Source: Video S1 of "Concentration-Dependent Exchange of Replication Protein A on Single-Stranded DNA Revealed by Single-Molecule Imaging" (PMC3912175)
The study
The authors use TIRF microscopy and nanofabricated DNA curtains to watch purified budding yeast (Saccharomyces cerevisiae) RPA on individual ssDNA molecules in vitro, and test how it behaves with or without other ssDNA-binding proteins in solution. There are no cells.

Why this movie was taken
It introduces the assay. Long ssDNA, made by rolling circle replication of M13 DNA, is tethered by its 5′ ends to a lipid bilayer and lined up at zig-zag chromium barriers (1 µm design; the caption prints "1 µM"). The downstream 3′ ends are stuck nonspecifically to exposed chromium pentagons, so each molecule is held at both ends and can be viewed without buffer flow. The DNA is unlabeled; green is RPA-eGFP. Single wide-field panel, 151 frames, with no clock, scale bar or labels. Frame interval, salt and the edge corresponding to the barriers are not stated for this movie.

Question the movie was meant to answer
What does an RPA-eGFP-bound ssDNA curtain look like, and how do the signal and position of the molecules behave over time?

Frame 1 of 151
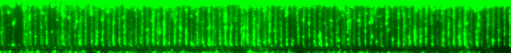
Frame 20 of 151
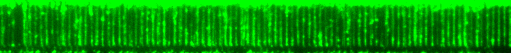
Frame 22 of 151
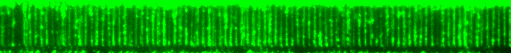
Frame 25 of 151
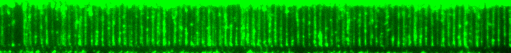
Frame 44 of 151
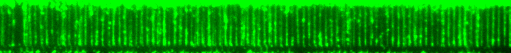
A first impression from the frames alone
A side patch on one filament flickers strongly but always bulges to the same side at the same height. Seen: the bulge sits on the same flank of the strand at nearly the same height in frames 1, 9, 13, 20, 22, 31, 43, 61, 63, 69, 91, 108, 125, 133, 138 and 146. It is weak or absent in 5, 26, 65 and 82, and weak again in 149-151. In 44 and 98 it stretches outward as a short spur. Known: a slack chain fluctuating thermally between two anchors should bulge to both sides, and its loops should wander. Inference: this patch is not a free loop, as the notes suggest for such patches. It is more likely a segment that repeatedly touches one sticky surface point, a hairpin or side branch on the ssDNA, or a short second molecule held beside the line. A protein aggregate stuck to the surface would not be expected to flicker this much.

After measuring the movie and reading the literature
A flickering side patch fixed beside one strand
One bright clump of RPA protein stays about 0.4 µm to the same side of one DNA line in all 151 frames and flickers more than a steady spot would, but other clumps in the field do much the same, so it looks like a clump held in place and jiggling rather than a switch.

What this cannot show comes first: identity, vertical motion and surface contact are untested, and there is no clear repeat in the 2 other movies opened (1 of 19 and 0 of 6 puncta off axis).

The claim kept concerns one patch. It lies on the right flank of a strand near the right end of the curtain, toward the 5′ barrier end. Its right flank was brighter than the left in 151 of 151 frames. The test can see the opposite result: with the patch removed, a spot placed on the left was found there in 151 of 151 frames. Fits put it left of the strand in 1 of 141 frames, or 3 of 139 with a wider window. The offset is about 0.4 µm by the Fig 1C bar (inferred).

The flicker is real. Contrast varies as 52±18, while none of 144 brightness-matched steady synthetic spots reached 18 (median 6.9). Drift is 0.02 px. Frame 150, listed as weak, is strong.

It is not special. Real places of similar brightness and contrast also flicker, and the patch is only at their 81st percentile. It ranks 11th of 125 puncta in absolute flicker and 58th in relative flicker. Nineteen of 27 tracked off-axis patches stayed on one side and 8 did not, an approximate count.

Sticking and releasing at one point predicts two states. One broad distribution was found, with little memory beyond a frame and no link between brightness and offset; faster exchange is not excluded. A wandering loop should visit both sides and does not. Strand sway is about a tenth of the offset, though raw brightness correlates with shift at r 0.13-0.32. Patch contrast is also partly shared with the strand axis and left flank (r 0.40-0.42). A vertical coherence present even in gaps is unexplained.

The best reading, about 65%, is a compact RPA-rich body held beside the strand, a DNA fold or branch or a short second molecule, jiggling faster than the frame rate.

All six source figures were viewed. Fig 1C shows the patch, unremarked; the kymographs have no sideways axis. The paper describes evanescent-field dimming and transverse fluctuations, and later work describes secondary structure in M13 curtain DNA. What is new is one measured example of familiar unevenness, so interest is low.

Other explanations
1. Repeated sticking and release at one surface point (first reader's lead idea). For: fixed position. Against: one brightness population, no dwell times, offset independent of brightness. Not excluded: exchange faster than the frame interval would look the same. About 13%.

2. Surface protein aggregate not joined to the DNA. For: fixed position. Against: steady spots flicker less (0/144 matched). Blinking or a loosely held aggregate could still flicker. About 12%.

3. Freely wandering slack loop. For: 1/141 or 3/139 fits left. Against: 0/151 frames with left excess >20 although the test finds an injected left spot in 151/151. About 3%.

4. Neighbour blur, drift, encoding or display scaling. Against: drift 0.02 px, injected spots, frame-mean correlation -0.03. For: clipping, and vertical coherence of about 0.36 everywhere including gaps, which is unexplained and can distort amplitudes. About 4%.

5. Whole-strand sway. For: r up to 0.32 with raw brightness. Against: amplitude 0.15-0.19 px. About 3%.

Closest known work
Nearest: PMC3912175 (opened), the source itself. Same: the same patch is visible in Fig 1C; it reports transverse fluctuation and evanescent-field dimming. Differs: those are Rad51-driven, whole-molecule, with no fixed side patch. Left as new: only the measurement that this one patch is one-sided and flickers.

PMC10313831 (opened, passages): M13 ssDNA curtain substrates have extensive secondary structure that RPA melts; a low-complexity template avoids it. A plausible source of folds. Differs: length and intensity measured, not side patches.

PMC7430644 (opened, passages): foci and loop capture on double-tethered RPA-ssDNA. Differs: needs RADX.

PMC10279920 (opened, passages): same curtain method. No side patches in passages read.

PMC10113159 (opened, passages): RPA droplets that wet surfaces, a possible aggregate route. Differs: human RPA, bulk.

PMC9169624 and PMC6929127 (opened, passages): HELB loops, and a review; neither describes this. The search did not return the original ssDNA-curtain methods papers, so absence from print is not established.

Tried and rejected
- Two-state switching: mixture model prefers one component.
- Hidden parallel filament at x=467: far rows of the same flank correlated with the patch (r 0.5-0.65), but own-side correlation was common to off-axis puncta (median 0.55 vs 0.21 mirrored), and column coherence was equal at peaks, flanks and empty gaps (0.36). Not evidence of a filament; its cause is unresolved.
- First side-injection control (another row of this strand): correct in only 84%, poor on the right. The repeat at the target row was correct in 151/151 each way. The 19/27 survey used the weaker routine without site-by-site controls and remains approximate.
- Left-end candidate (x≈14): bright in frames listed as weak, so the wrong strand.
- Wide flank box: diluted the signal and did not separate the first reader's frames.

